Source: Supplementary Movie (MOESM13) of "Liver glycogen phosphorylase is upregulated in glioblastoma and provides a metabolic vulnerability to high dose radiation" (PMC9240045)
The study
The authors use a lentiviral shRNA to stably knock down PYGL, the liver isoform of the glycogen-degrading enzyme glycogen phosphorylase, in cultured human glioblastoma cells, and test what this does to the cells with and without high-dose ionising radiation.

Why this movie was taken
It is one of a set of live films comparing control (shControl) and PYGL-knockdown (shPYGL) U87MG cells, irradiated or not. This one shows shPYGL cells that were not irradiated. DNA is labelled in living cells with SiR-DNA, a far-red Hoechst-based dye, presumably the red signal here; nothing else is labelled. There is a single panel. The methods describe spinning-disc confocal imaging every 2 min with a 20x or 63x objective; which objective was used here is not stated. No clock or scale bar is visible in the supplied frames, and the file may contain repeated frames.

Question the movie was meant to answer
In PYGL-knockdown cells that have not been irradiated, what do the nuclei and their DNA do over time, and if a cell enters division, how does it proceed?

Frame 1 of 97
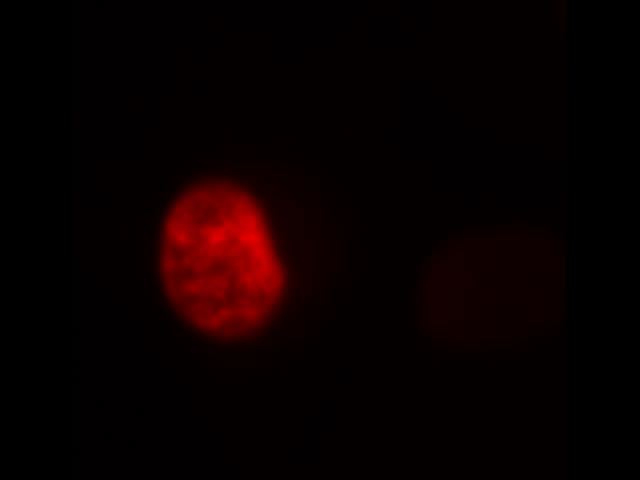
The film follows human glioblastoma cells depleted of PYGL, an enzyme that releases glucose-1-phosphate from stored glycogen. Normally a cycling cell replicates its DNA, condenses it into chromosomes, dismantles its nuclear envelope, aligns sister chromatids on a spindle and pulls them into two daughters. SiR-DNA binds the DNA minor groove, so it reports where chromatin lies and how compact it is; the spindle, envelope, cell membrane and glycogen stay unseen. Without irradiation, the movie asks whether PYGL loss alone disturbs this sequence.

The brightly labelled cell has not yet entered overt mitosis. Its chromatin fills a single, smoothly bounded oval nucleus, which suggests an intact envelope, and denser patches alternate with weaker zones that are probably decondensed chromatin or nucleoli. No separate chromosomes are resolved. The coarse texture could be ordinary interphase heterochromatin or the start of prophase condensation, and one frame cannot decide between them. One flank is flattened with a shallow indentation, perhaps where cytoskeleton or a centrosome presses on the nucleus, though this is a guess. A neighbouring nucleus is barely detectable and featureless, probably because it lies out of focus or took up less dye, so its dimness says little about its DNA content.

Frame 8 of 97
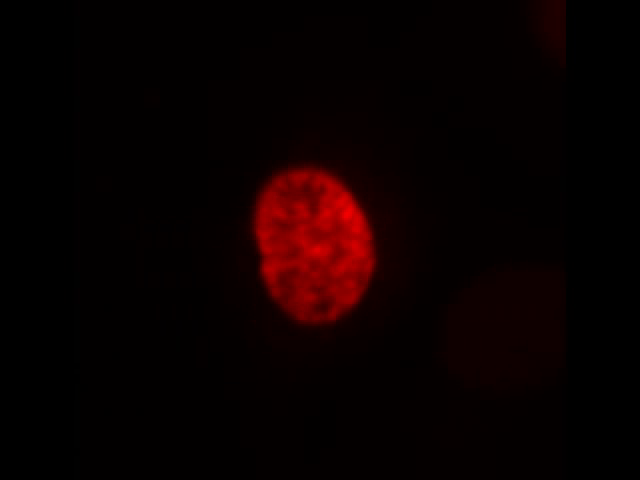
The chromatin of the bright nucleus has probably begun to condense, as in early prophase, although the cell has not broken down its envelope. The blurry, uneven patches have given way to a finer, higher-contrast network of short dense strands throughout the nucleus. Condensin-driven chromatin compaction would produce this texture, but the nuclear rim has also sharpened, so better focus could account for some or all of it. The DNA still fills one closed oval of nearly the same size, with no free chromosomes.

The flattened flank has rounded out, so that shape was transient, and a small notch now marks the opposite side. Microtubule motors or a centrosome pulling on the envelope could make such a notch, as could a fold, or rotation of the nucleus. The nucleus has also moved closer to its dim neighbour, which shifted in a different direction, so stage drift alone cannot explain the displacement. Cell migration or cytoskeletal pulling on the nucleus is likely. Repeated frames may make the change look abrupt.

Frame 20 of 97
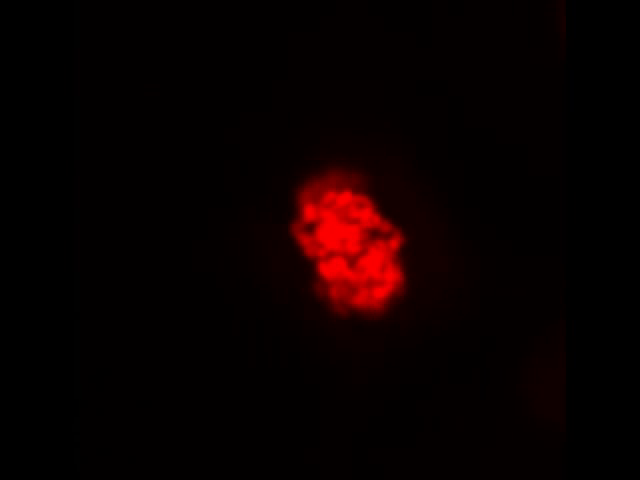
The cell has entered mitosis and is now most likely in prometaphase, with its nuclear envelope broken down. This confirms that the earlier texture was at least partly prophase condensation and not just better focus. Chromatin first coarsened into thick, winding threads inside a still smooth oval; the closed outline was then lost quickly, leaving a smaller, lobed mass of dense clumps and short rods separated by DNA-free gaps. Condensin compaction would concentrate SiR-DNA into less volume and so brighten it, although a focus shift may add to this. CDK1-driven disassembly of lamins and pores normally removes the envelope and lets spindle microtubules reach kinetochores.

The chromosomes have not formed a metaphase plate. Blurred chromatin at both ends of the mass probably lies above or below the focal plane, as expected if the cell is rounding up. PYGL loss therefore has not prevented this unirradiated cell from entering mitosis; whether its chromosomes align and separate properly remains open.

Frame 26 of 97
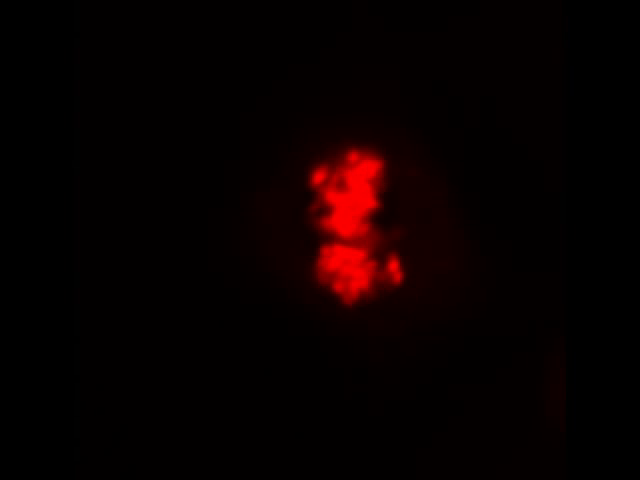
The cell is still in prometaphase, and its spindle is now probably gathering the chromosomes toward an equator. The broad, lobed mass has become a narrower, longer band, as expected if a forming metaphase plate is seen nearly edge-on, with the spindle poles lying out to either side. Kinetochore-microtubule attachments and chromokinesins normally drive this congression. Each image is held for several frames, so the rearrangement fits within one imaging step, nominally 2 min; the path individual chromosomes took is not seen.

Alignment is incomplete: one compact chromosome clump lies off each flank of the band, on opposite sides. These are probably chromosomes still near the poles, whose unattached kinetochores would normally keep the spindle checkpoint active. A narrow, DNA-poor gap also crosses the band. Anaphase is unlikely, because the two parts lie end to end rather than as facing parallel plates; uneven packing or chromatin outside the focal plane fits better. Such stragglers are common in normal prometaphase, so they do not yet indicate a PYGL-related defect.

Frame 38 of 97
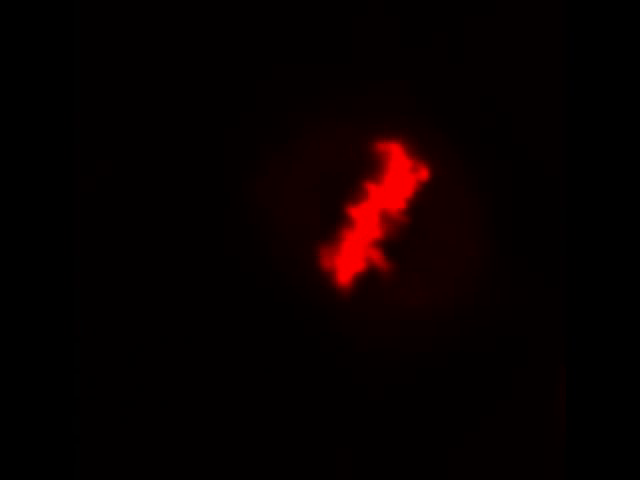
The cell has brought nearly all its visible chromosomes into a metaphase plate, so it is in late prometaphase or early metaphase. The two separate clumps beside the band are gone, most likely because their kinetochores gained spindle attachments and they congressed, though they could have left the focal plane. The band first narrowed and then became continuous as its internal gap closed, which further argues against the earlier gap being anaphase. Short projections still stick out from both faces; these are probably chromosome arms, which normally trail outside the plate while kinetochores sit at the equator, but a few late-aligning chromosomes cannot be excluded.

The plate has also tilted in the same direction over two steps, suggesting that the whole spindle is turning. Cortical dynein pulling on astral microtubules commonly does this. Sister chromatids have not visibly separated. Alignment is therefore largely achieved despite PYGL depletion; segregation remains untested.

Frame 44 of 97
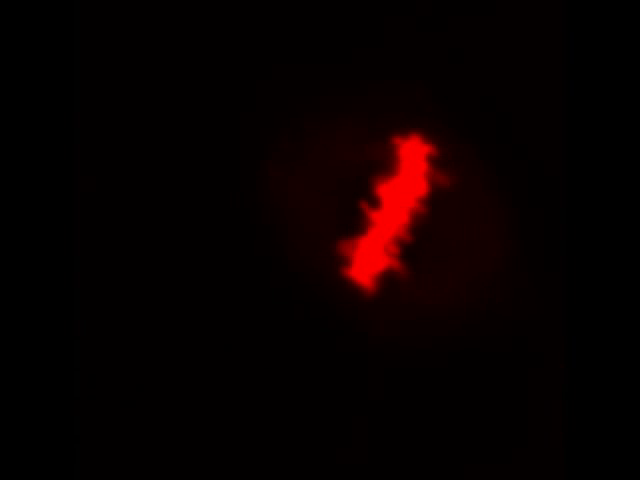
The cell is still holding its sister chromatids together while it tidies the metaphase plate. The chromatin band has become straighter and more even in thickness, with its narrow waist filled in, as expected when kinetochore microtubules pulling toward opposite poles keep moving chromosomes toward the equator. The rounded chromosome segment that bulged from one face near the plate's end is gone, leaving only a faint, thin projection. It was probably drawn into the plate, although it could have turned out of focus.

Fine spikes remain on both faces, which fits trailing chromosome arms better than unaligned whole chromosomes. The plate has turned by only a few degrees. It also moved sideways together with the faint dye haze of the cell body, so that displacement reflects cell movement or stage drift more than spindle movement within the cell.

No gap splits the plate lengthwise, so anaphase has not begun. Normally, cohesin persists until the spindle checkpoint is satisfied and APC/C activates separase; whether the checkpoint is still signalling cannot be seen here.

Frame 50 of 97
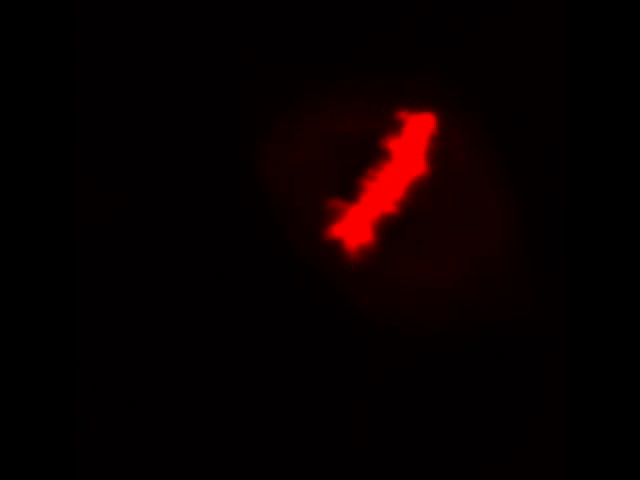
The cell remains in metaphase, with its sister chromatids still held together, while the spindle turns within it. The plate has rotated by roughly ten degrees, opposite to its small turn in the previous interval, so the spindle is probably rocking rather than turning steadily. The plate has also shifted, but the faint dye haze of the cell body moved the same way by more than half as much. Cell movement or stage drift therefore explains much of the displacement, and only the smaller remainder, which leaves the plate slightly off-centre, suggests repositioning inside the cell. Cortical dynein pulling unequally on astral microtubules could cause the rotation and this offset, although the spindle and cortex are unlabelled.

The chromosomes have also become more tightly confined to the equator: several fine projections, including the faint one and a small loop on the same face, are gone. Their arms may have been drawn into the plate, or turned out of focus as the spindle rotated. A thin arm still protrudes near one end of the plate, on the opposite face.

No lengthwise gap or paired chromatid masses are visible, so anaphase has not begun. PYGL-depleted cells can evidently hold a compact plate, but segregation is still untested.

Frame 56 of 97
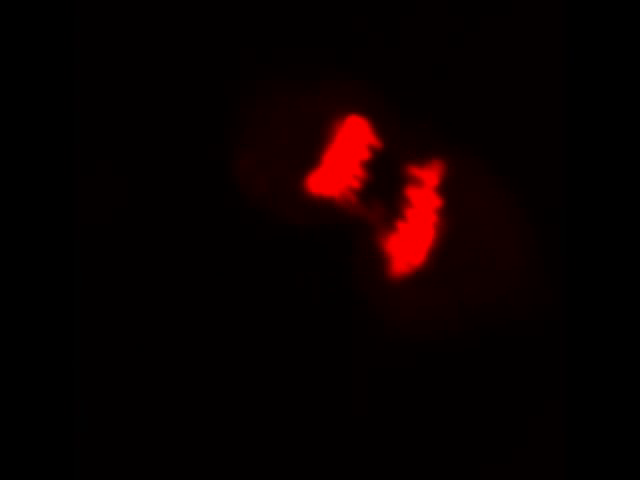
The cell has entered anaphase: its sister chromatids have separated into two facing masses, one on each side of the former plate. This normally requires checkpoint silencing, APC/C activation and separase cleavage of cohesin. Teeth of chromatin point inward from both masses, as expected when kinetochores lead poleward and chromosome arms trail. Intact plate and separated masses are consecutive images, so the masses moved apart by about half the former plate's length within one imaging step.

The dye haze of the cell body is now pinched between the masses, especially on one side, suggesting that an actomyosin cleavage furrow is already ingressing and that this is mid to late anaphase.

Segregation is not entirely clean. A faint strand spans much of the gap near one edge, probably stretched trailing arms or a thin chromatin bridge from entangled or incompletely resolved sisters; an out-of-focus lagging chromosome is possible. The masses also differ in shape, but tilt could explain that. PYGL-depleted cells can therefore initiate segregation, but one strand cannot be attributed to PYGL loss: in other human cell lines, SiR-DNA under imaging light itself entangles sister chromatids and causes anaphase bridges [PMC10509460], although the severe ones described there join nearly all the chromatids.

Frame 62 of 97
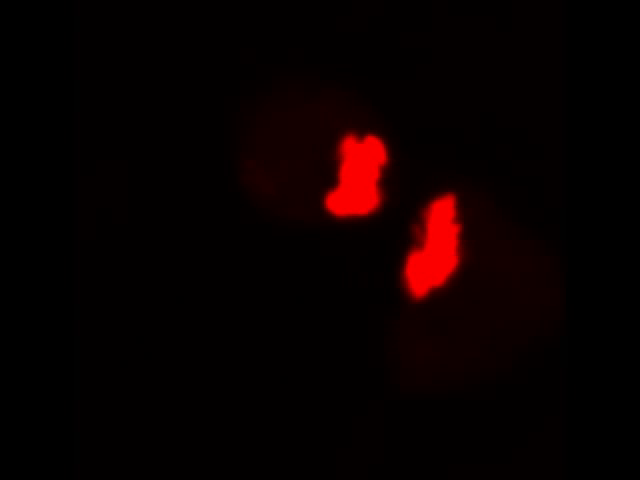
The cell has probably passed from late anaphase into early telophase, with cytokinesis advancing. Both chromatid sets are shorter and blunter, and most of their inward-pointing teeth are gone, as expected when trailing arms shorten and chromosomes cluster into a compact disc. Nuclear envelope reassembly normally begins around now, but it is unlabelled, and the dense SiR-DNA signal shows no decondensation yet.

The chromatin masses are only slightly farther apart, while the dye haze forms two more distinct bodies with a dark zone between them, so the furrow has probably ingressed deeply. Each mass lies near the division-facing side of its daughter, and one has turned noticeably, perhaps as the daughters reshape and their spindle connections loosen.

The faint strand no longer spans the gap. Stretched arms that retracted would explain this best, although a bridge that resolved, broke, thinned below detection or left focus remains possible. A small faint tuft persists on one inner face, so a lasting bridge is less likely but not excluded.

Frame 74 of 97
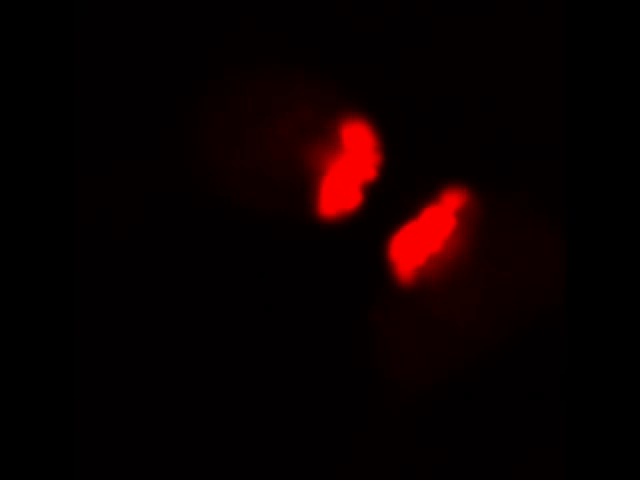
The daughters are moving through telophase and have probably begun to spread again. The dye haze of one now reaches farther from the division site and has a less distinct edge, consistent with a mitotically rounded cell flattening back onto its substrate, though defocus could contribute. The haze-free zone between them persists, so cytokinesis is probably far advanced, but final abscission cannot be seen.

One chromatin mass has turned by about twenty degrees in two steps, until it lies squarely across the division axis, while its sister turned much less. The two masses began this interval almost parallel and are now clearly not, so each daughter's chromatin is reorienting on its own. Their spacing is almost unchanged, so poleward separation has largely ended. Both outlines are smoother, as expected when chromosomes cluster and an envelope re-forms around them, though the mass that turned more now ends in a small blunt lobe. Neither has swollen into a round interphase nucleus. A diffuse glow on each pole-facing side is probably chromatin above or below focus in a tilted disc, though early decondensation is possible.

The inner tuft is gone and no strand is visible between the masses, which further weakens the case for a lasting bridge. This PYGL-depleted cell has thus produced two separate chromatin sets.

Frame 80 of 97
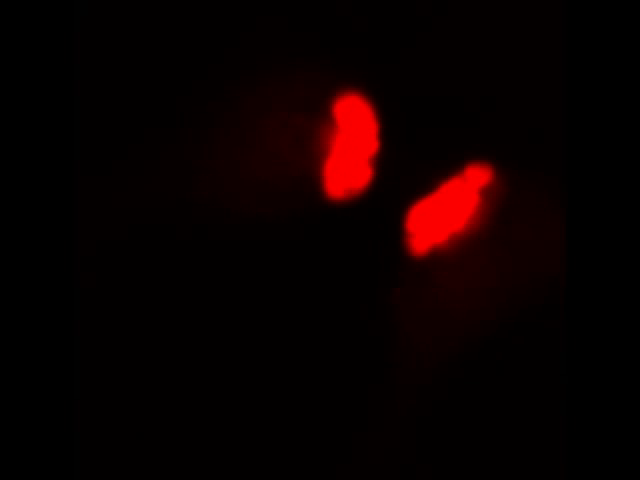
The daughters are continuing through telophase and probably crawling apart as they spread. Their chromatin masses are slightly farther apart, and one daughter's dye haze tapers farther from the division site, consistent with renewed adhesion and protrusion. Anaphase B spindle elongation is unlikely this late. Both masses also shifted in a shared direction, which could be stage drift or movement of the pair, but one turned by about twelve degrees and moved relative to its own cell-body haze, so the two masses now diverge in orientation even more.

Both masses look somewhat thicker, and their notches are shallower. Early nuclear expansion, as import resumes through a re-formed envelope, could do this. However, the glow on the pole-facing sides has shrunk as the masses widened, so tilting of the discs into focus may explain much of it. Signal saturation hides any internal decondensation.

One daughter still carries the rounded lobe at the end of its mass, about half as wide as the rest and set off by a waist. It remains joined, so it is not a micronucleus. No chromatin bridge is visible.

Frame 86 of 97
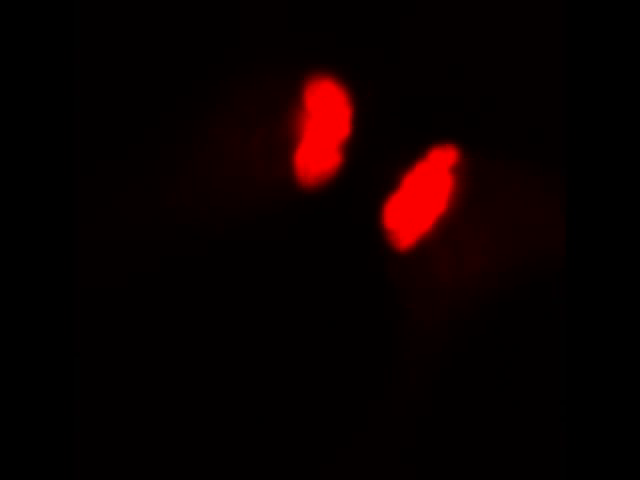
The daughters are still in telophase, settling their chromatin into smoother, more compact bodies, but neither has yet formed a swollen, round interphase nucleus. The lobe at the end of one mass has kept its width; its waist looks slightly shallower, but the change is too small to tell absorption of the lobe from a change of view as the mass turned. It is still joined to the rest of the set, so it is not a micronucleus. That mass turned by roughly ten to fifteen degrees, bringing it closer to parallel with its sister. Residual spindle microtubules, centrosomes or cell reshaping could turn it.

Both masses moved together in one step with their spacing nearly unchanged, so this interval does not support continued crawling apart. Stage drift could explain much of the shift, yet one daughter's faint dye haze moved less than its chromatin, suggesting some nuclear movement or cell spreading as well. Softer margins at the ends of the other mass could reflect early decondensation, but tilt or defocus is as likely. No bridge is visible.

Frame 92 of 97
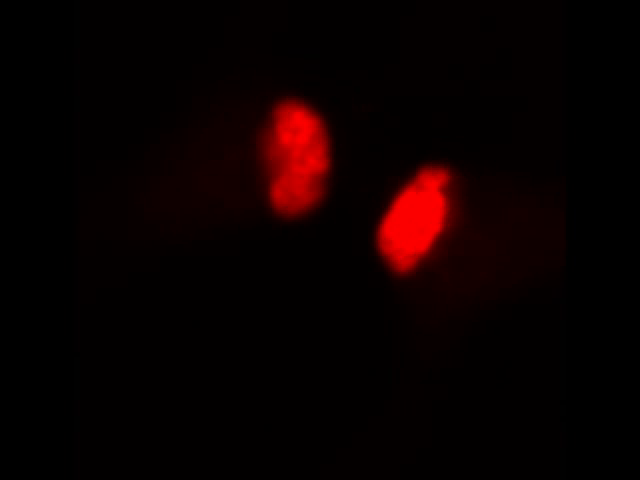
The daughters are leaving telophase as their chromatin decondenses and their nuclei begin to re-expand. One nucleus has become broader by about a tenth, rounder and smoother in outline, and its solid, saturated SiR-DNA signal has given way to dimmer patches and strands, as expected when the same DNA spreads through more volume. Normally, phosphatases reverse CDK1 phosphorylation, condensin activity falls, and nuclear import through a re-formed envelope drives swelling. Its sister lags: only its two ends have dimmed and become textured, while its middle stays dense. Defocus or tilt may exaggerate this difference, but dimming alone would not readily broaden the nucleus.

The nuclei are also about a tenth farther apart. Beyond a shared shift that could be drift, the more expanded nucleus moved farther, probably as its daughter spreads. The sister's terminal lobe remains joined to it, now dimmer and notched at its base, so it has not been absorbed. No bridge or separate micronucleus is visible, so this PYGL-depleted cell appears to be completing nuclear division.

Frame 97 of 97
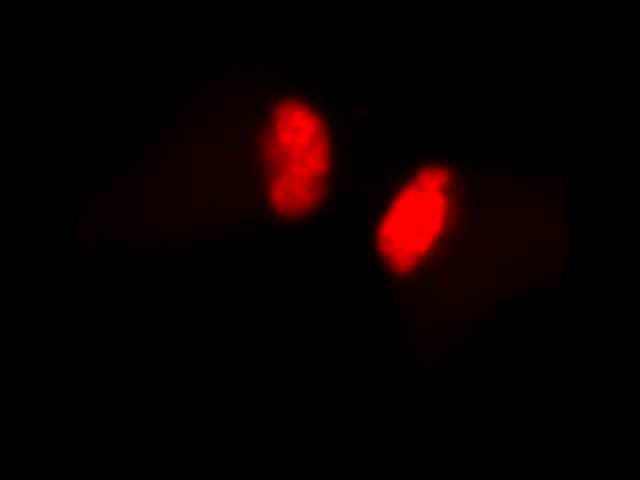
The daughters show no visible change: nuclear outlines, spacing, chromatin texture and the faint cell-body haze all match the previous view, so these are most likely repeated frames of one time point. They cannot show that decondensation has stalled, or that the lagging sister is failing to catch up.

The film therefore ends with the daughters between telophase and early G1. One nucleus is partly re-expanded, while its sister is still dense, with its terminal lobe notched but attached. Whether that lobe is later absorbed or stays as a nuclear irregularity is unknown, and abscission was never visible.

Overall, this unirradiated PYGL-depleted cell condensed its chromosomes, aligned them and separated them into two sets, with only a transient strand in anaphase and no visible lasting bridge or separate micronucleus. Loss of the nuclear outline and sister separation lay about six imaging steps apart, so the cell showed no long mitotic arrest. PYGL loss alone thus does not necessarily block mitosis, but one cell in limited focal depth cannot exclude modest delays or occasional errors. Nor can a clean-looking division rule out effects of the dye, since SiR-DNA can reduce entry into mitosis without changing how long mitosis lasts [PMC5962532].

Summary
PYGL, the enzyme depleted here, releases glucose-1-phosphate from glycogen. SiR-DNA shows chromatin only, so spindle, envelope and metabolism are inferred. Apart from the first frame, each image is held for about six frames, so the 97 frames contain 17 images. Intervals can be counted in imaging steps; the methods suggest 2 min per step, but no clock confirms this.

One glioblastoma cell began with a closed oval nucleus (frame 1), and its chromatin probably began condensing by frame 8. By frame 20 the nuclear outline was lost, consistent with envelope breakdown and prometaphase. Chromosomes gathered into an incomplete plate with two outlying clumps (frame 26), which had joined or left focus by frame 38. The plate tightened and rocked through frame 50, possibly through dynein pulling on astral microtubules. By frame 56 sister chromatids had separated, with a faint strand between them and a probable cleavage furrow. The strand was gone by frame 62. The chromatid sets smoothed and turned independently through telophase (frames 62–86). By frame 92 one daughter nucleus was clearly re-expanding while its sister lagged, and frame 97 was unchanged. Abscission was not visible.

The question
The movie answers the question partly. This unirradiated PYGL-depleted cell entered mitosis (frames 8–20), aligned nearly all its visible chromosomes (frames 26–50), segregated them into two sets (frames 56–62) and began rebuilding nuclei (frame 92). The two early outliers and the anaphase strand were temporary, and no lasting bridge or separate micronucleus was visible. Loss of the nuclear outline and sister separation were five to seven imaging steps apart. In the companion film of an unirradiated control cell the same passage took about six to eight, also with a late-aligning chromosome cluster. PYGL knockdown therefore does not necessarily block or greatly prolong division.

With one cell per condition and limited focal depth, the films cannot show whether division is slightly slower or more error-prone. Equal step lengths in the two films are assumed, and knockdown level cannot be seen. The effect of radiation is untested here.

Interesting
First, a faint strand spanned the anaphase gap at frame 56. It could be stretched chromosome arms or DNA still entangled between sisters. SiR-DNA under imaging light can itself cause anaphase bridges [PMC10509460], so the dye is a rival cause to PYGL loss. The control shows no strand, but its faintest signal is clipped to black. I am confident the strand was there, but unsure what it was. Staining for PICH and BLM, which mark ultrafine bridges, and counting strands in control and knockdown cells with a histone reporter instead of the dye would help.

Second, the daughters decondensed unequally (frames 92–97). This could reflect different timing of envelope re-formation or nuclear import, or just tilt and focus. The irradiated control cell that divided without catastrophe shows a similar inequality, so it is not specific to PYGL loss. Confidence is moderate that one nucleus expanded first, and low that this matters. Full z-stacks with a nuclear import reporter and a lamin marker would test it.

Third, the lagging nucleus kept a terminal lobe (frames 68–97). The lobe may descend from the forked chromatin end at frame 56, which lies opposite the strand's end, so the strand is probably not its source. Confidence in that lineage is low. One daughter of the unirradiated control also kept a terminal lobe, so it may be ordinary nuclear shape. Envelope labelling and longer imaging would show whether the lobe is absorbed, persists or becomes a micronucleus.

